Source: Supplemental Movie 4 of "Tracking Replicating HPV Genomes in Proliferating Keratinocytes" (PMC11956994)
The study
The authors build a system to follow human papillomavirus 18 (HPV18) genomes in living human foreskin keratinocytes. A bacterial sequence, ANCH3, is inserted in the viral genome; a protein that binds it, ParB-GFP, is made from a separate small replicon that needs HPV18 proteins to replicate.

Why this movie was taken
To view tagged viral genomes together with host DNA and microtubules in dividing cells. The cells are a non-clonal pool (HFK HPV18-ANCH a/s ParB-GFP), so GFP level varies and some cells lack it. Green is ParB-GFP: dots mark tagged genomes (one dot may hold several), while unbound protein gives a diffuse, mainly cytoplasmic signal. Blue is host DNA (SPY-650 dye); red is microtubules (SPY-555 tubulin dye). Single panel: deconvolved confocal stacks shown in 3D view. Frames are about 13 min apart; the printed clock runs from 0:00:00 to 22:31:58 (h:min:s). Scale bar 5 µm.

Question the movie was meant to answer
Where are the viral genomes relative to host chromosomes and microtubules as cells divide, and where are they afterwards?

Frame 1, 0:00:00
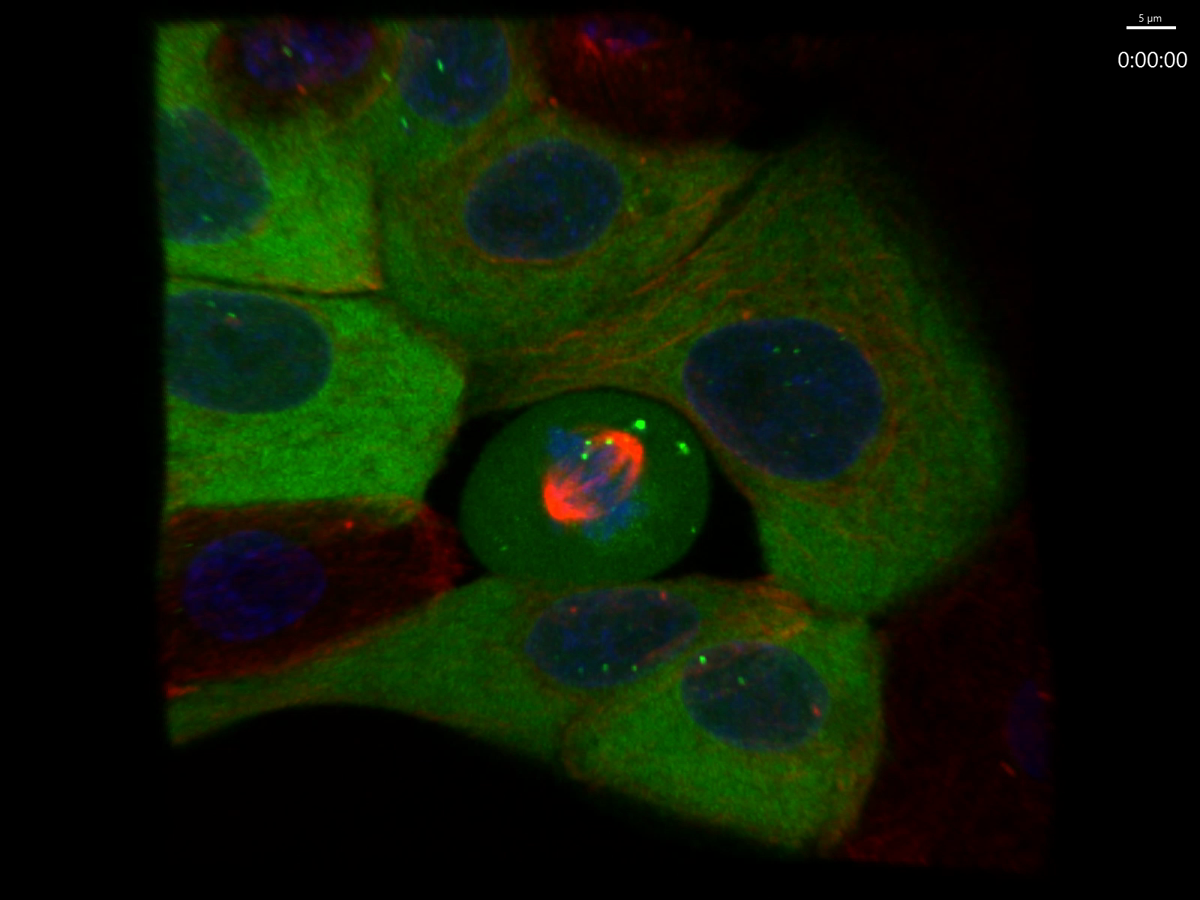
HPV18 persists in these keratinocytes as circular DNA separate from the host chromosomes, so each division risks leaving viral genomes outside the daughter nuclei. In other work, the viral E2 protein tethers papillomavirus genomes to mitotic chromatin; for HPV18's group the partner is debated, and the spindle and a kinesin have also been proposed (PMC3717712). Here ParB-GFP gathers on ANCH3 and turns tagged genomes into dots, so the movie can test whether they follow chromosomes, spindle or neither, and where they end up.

Most cells are in interphase: unbound ParB-GFP fills the cytoplasm and is largely kept out of the nuclei, where several cells hold a few dots, while microtubules form a fine cytoplasmic array. Cells showing microtubules but little or no diffuse GFP probably lack enough reporter, so missing dots there do not prove missing virus.

The central cell has rounded up in mitosis, apparently at metaphase: a compact bipolar spindle has formed, with DNA lying across its middle and projecting on both sides. Its genomes are already split in position. A few dots lie at the chromosomes and spindle. The brightest sits about 1 µm outside one spindle pole, off the plate, and another bright one lies about 4 µm farther into the cytoplasm, with no visible contact. In this 3D view, overlap with DNA or microtubules does not prove attachment.

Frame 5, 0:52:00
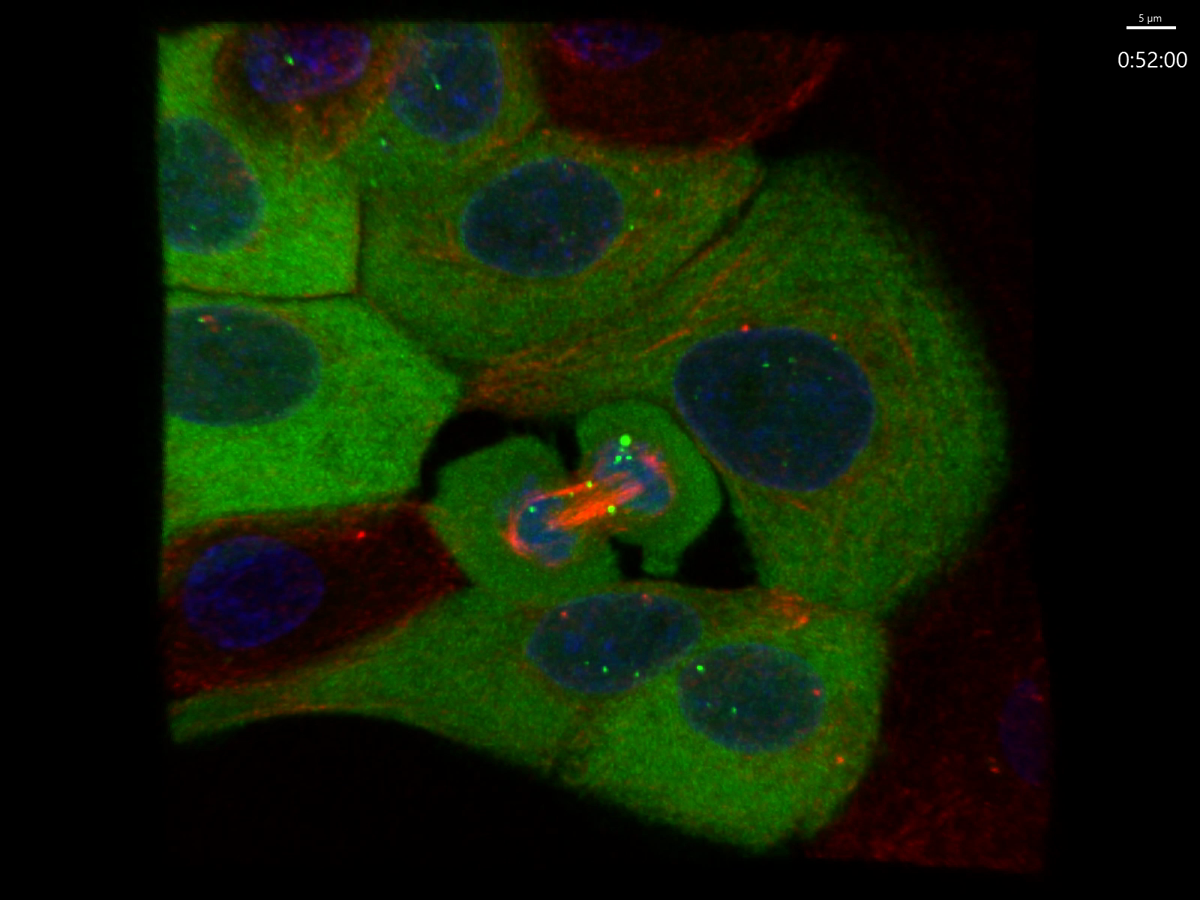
The central keratinocyte has divided its chromosomes and is now in cytokinesis, but its viral genomes have not been shared out as cleanly. It stayed at metaphase until at least 0:26, separated its chromatids by 0:39, and by 0:52 a furrow is pinching around microtubules bundled into a central spindle between the two DNA masses.

A cluster of ParB-GFP dots, including the brightest, now lies at one chromosome set, while the other has only one obvious dot. Small dots gathering there in anaphase fit genomes riding on chromatin. The brightest dot stayed beside that pole through metaphase, so the chromosomes may simply have moved to it.

Other genomes lagged: at 0:39 dots remained between the separating chromosomes. At 0:52 two bright ones lie along the central spindle near the furrow, and a weaker one lies on the other daughter's side of it. At 0:13–0:26 a dot lay just beyond the plate at each end, so these laggards were probably never carried by chromosomes. The constriction probably swept them in; microtubule binding is possible but unproven.

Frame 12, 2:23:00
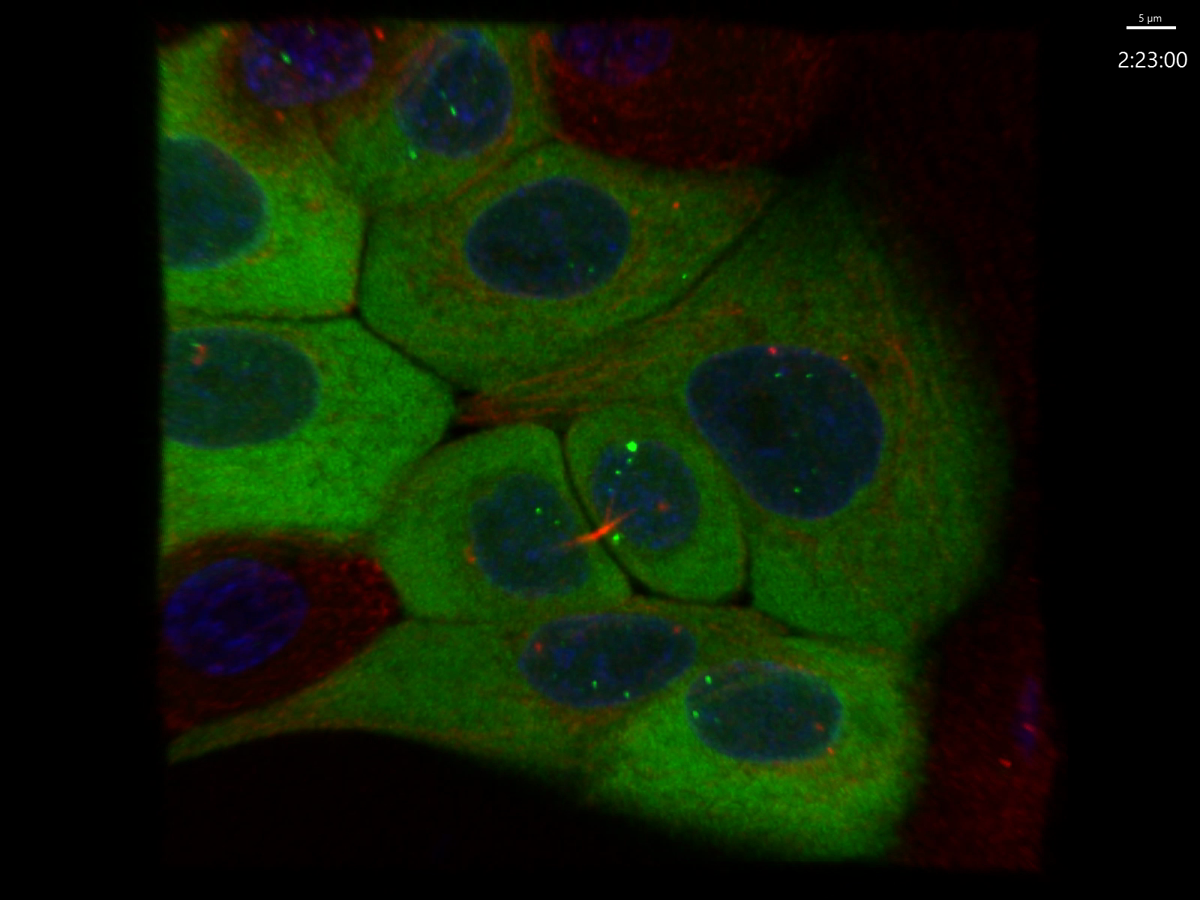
The two daughters are returning to interphase, and the viral genomes have been shared out unequally. The furrow closes by about 1:18, squeezing the central spindle into a midbody bundle that thins but still links the daughters at 2:23, so final abscission is not evident. Meanwhile the chromatin decondenses, the nuclei swell and round, and diffuse ParB-GFP is again lower inside them, which fits resealed nuclear envelopes. The daughters also respread, closing the gaps to their neighbours.

Both bright genome foci that lagged at the furrow end up in the same daughter, the one that already had the brightest dot. One moves up to the edge of its nucleus. The other stays beside the midbody as the bundle shrinks, arguing against firm attachment to those microtubules. The weaker laggard goes the other way: it closes steadily on the sister's nucleus and overlies it by about 1:44. So one of the sister's two small dots had lagged, and lagging does not always end in stranding. The brightest dot remains at the nuclear rim, possibly outside the envelope, while smaller dots overlie chromatin. Dot number is not genome number, but chromatin-associated dots seem to enter nuclei while others are stranded at the periphery.

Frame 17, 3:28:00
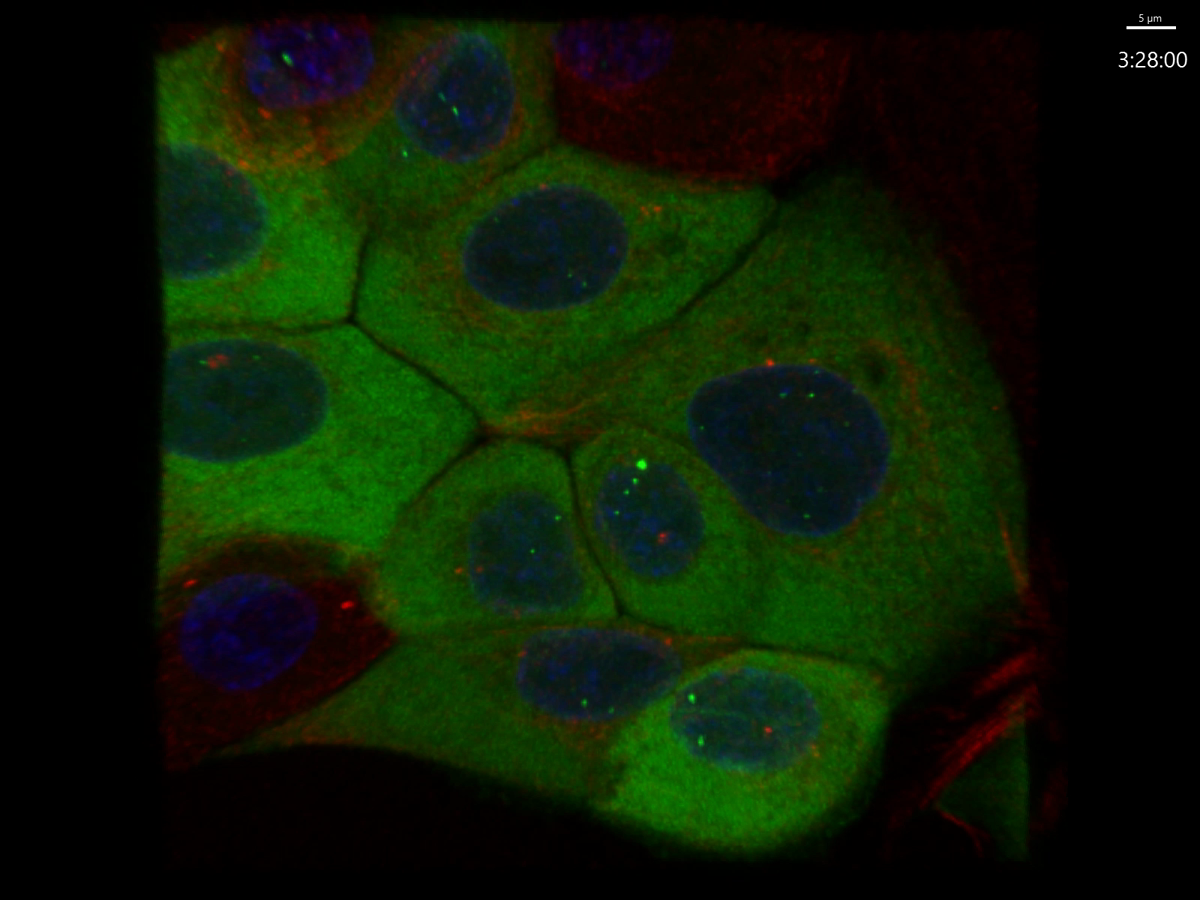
The daughters are completing their separation while the unequal sharing of viral genomes persists. Their midbody microtubules break on the sister's side by 2:36, leave a remnant mainly on the brightest-dot daughter's side by 2:49, and are gone by 3:15. Abscission has probably occurred, although the membrane cut itself is not visible.

The stranded genome focus keeps its place at that daughter's nuclear edge through 3:15, after the bundle has gone, so it does not need those microtubules to stay there. It is missing at 3:28; it may have moved out of view, dispersed or been lost, and one frame cannot tell. The brightest dot still sits at the nuclear rim with no clear entry, while smaller dots remain over chromatin.

The sister's two dots part abruptly: about 1.5 µm apart at 3:15, they are over 4 µm apart at 3:28, because the weaker one, the former laggard, moves across the nucleus. That is far more than the small shifts of dots in neighbouring interphase nuclei, which suggest confinement. It may not be held by chromatin, and could lie in cytoplasm above or below the nucleus.

At the colony edge, a ParB-GFP-poor cell withdraws and microtubule-rich processes appear in the gap, probably from migrating cells.

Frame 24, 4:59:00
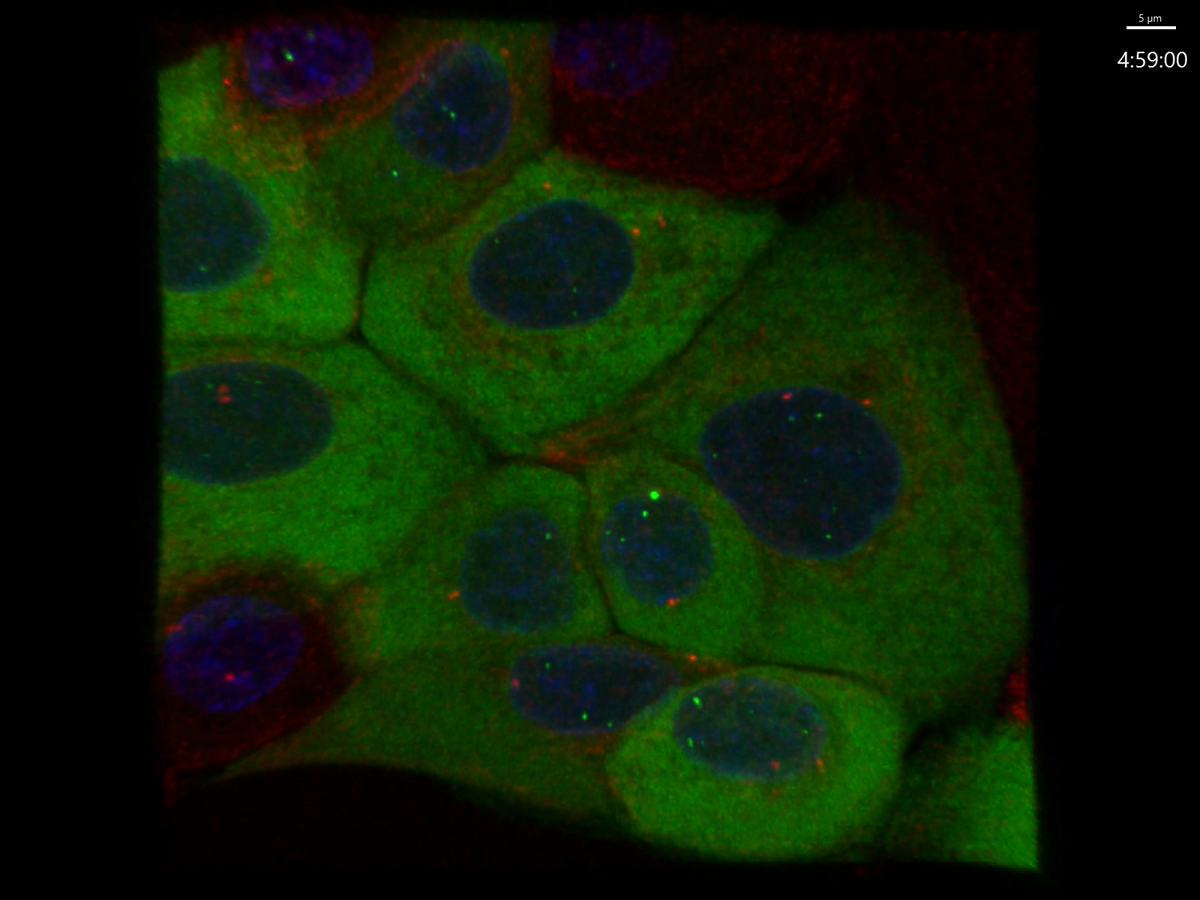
Both daughters are now in early interphase, and the main genome positions set during mitosis persist. The brightest focus stays at its daughter's nuclear rim, moving with the nucleus rather than passing inside, while smaller dots remain over chromatin. A faint DNA-dye-positive knob, about 1 µm across, now projects from the nuclear outline right beside the focus, so the focus may adjoin a bleb, micronucleus or cytoplasmic DNA body. In that cell, a tubulin-rich spot, probably the centrosome, shifts to the opposite nuclear edge, so the focus is not being gathered there along microtubules. The focus missing at 3:28 does not reappear at its old site, making a one-frame dropout unlikely.

The sister's weaker dot keeps travelling, reaching the far side of the nucleus, about 8 µm from its steady partner, by 3:54. It then fades from 4:07 and is no longer clear at 4:59, so the sister shows one firm nuclear dot. The second may have left the detectable depth, dispersed or been lost.

A neighbouring non-dividing cell keeps a dot outside its nucleus throughout, so extranuclear foci can last for hours. Another interphase nucleus loses its GFP-lined groove, probably a smoothing envelope fold, while its dots stay peripheral.

At the colony edge, the microtubule-rich processes thin and withdraw as a ParB-GFP cell spreads in. They were probably retracting tails, not advancing cells as I suggested.

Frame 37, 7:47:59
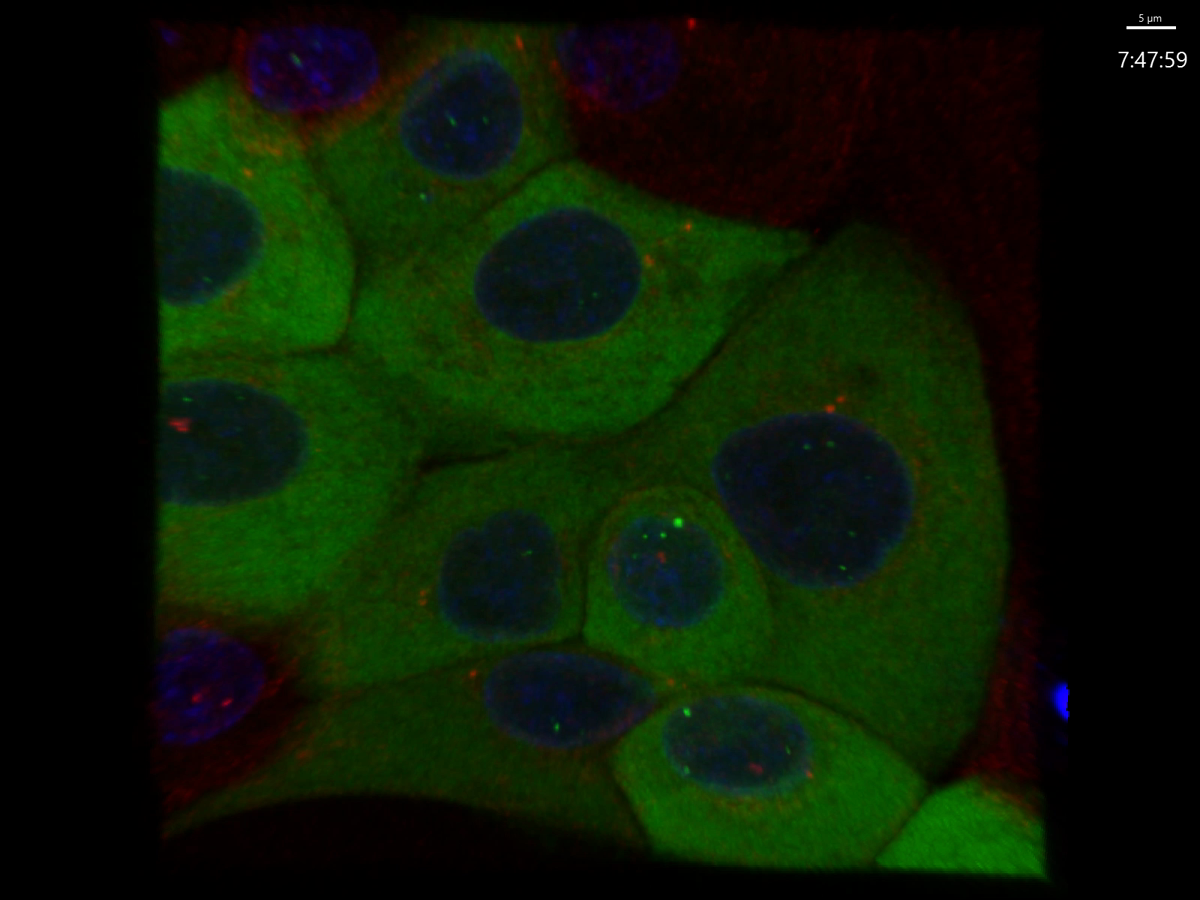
Both daughters are progressing through interphase, and the unequal viral inheritance persists without visible correction. The brightest focus still sits at the nuclear rim with the small DNA-dye knob beside it; as its nucleus turns slightly, the focus and the nearest chromatin dot shift together. That suggests a hold on the nuclear surface or nearby structures, without proving a tether. The tubulin-rich spots mostly keep to the far nuclear edge until 7:35, apart from one that overlies the nucleus at about 5:25–5:50, and at 7:47 they lie over the nucleus. If these are centrosomes, they have moved without drawing the focus along. The sister keeps one clear nuclear dot.

In the large neighbouring nucleus, dots stay in much the same places for hours, supporting confinement; the upper neighbour's extranuclear dot also persists, though fainter. Dots stretched in several cells at 7:47 probably reflect motion during imaging, which also hides the fainter ones.

The sister spreads as the microtubule bundle beside it disappears, while its partner stays compact. Intensely stained DNA appears at the colony edge from about 7:22, perhaps from a dying or mitotic cell.

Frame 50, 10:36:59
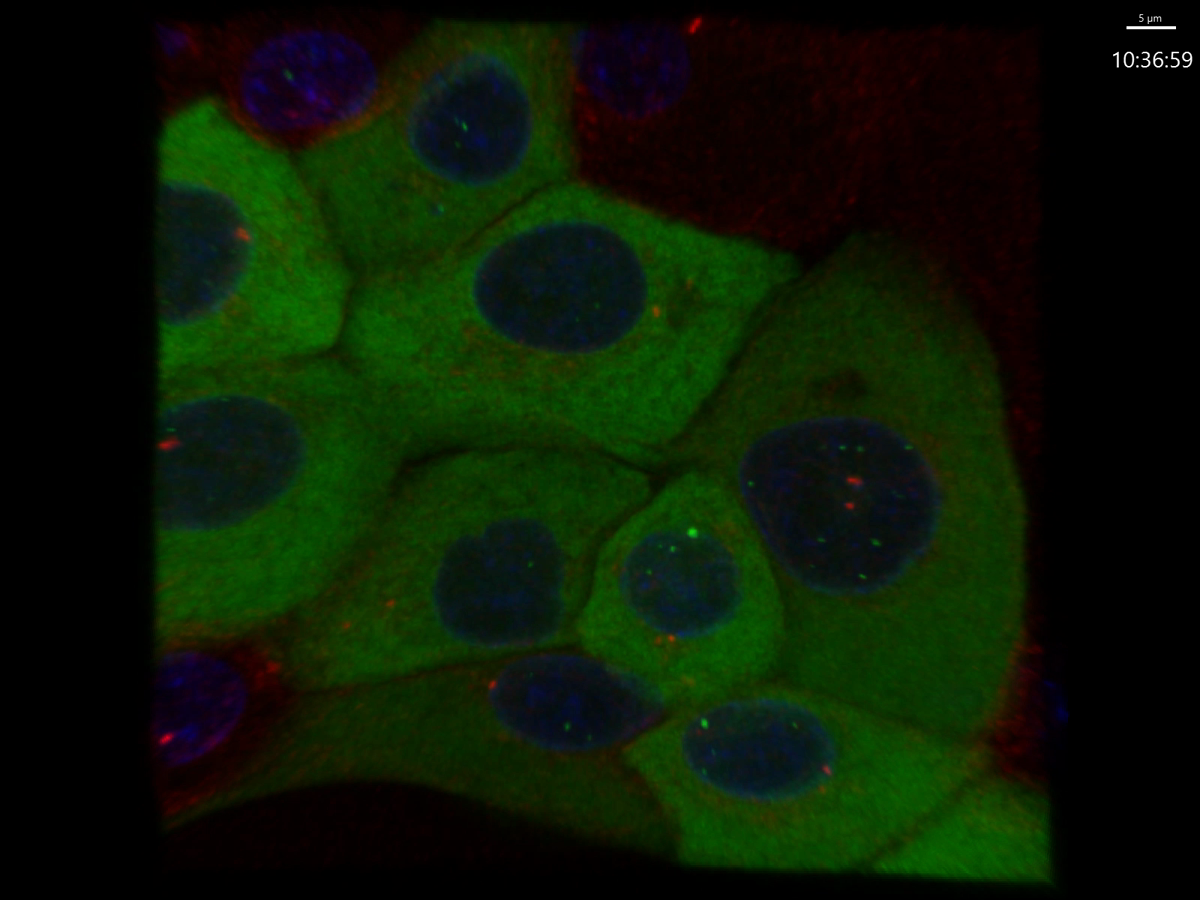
The large non-dividing neighbour keeps a steady set of viral genomes as its centrosomes are repositioned. It shows about seven nuclear ParB-GFP foci at 10:36, the same as through most of the previous hours; the four or five visible at 7:47 were a one-frame low when dots were blurred. So nothing here reports replication, and the dots keep their places relative to one another.

Two tubulin-rich spots start at its nuclear edge; by 8:26 one overlies the nucleus, and by 10:36 the two lie close together there. If these are centrosomes, the cell has probably passed the start of S phase, but its nucleus stays intact and no spindle forms.

The daughters keep their unequal inheritance. The brightest focus has held the nuclear rim for over nine hours, while its cell's tubulin spots return to the far edge by about 8:26, again without drawing it along. This compact daughter becomes angular as it spreads and tightens contacts with its neighbours.

The condensed DNA at the colony edge stays compact, then fades after 9:45 without visible segregation, so a dying cell or one leaving view is likelier than a completed mitosis.

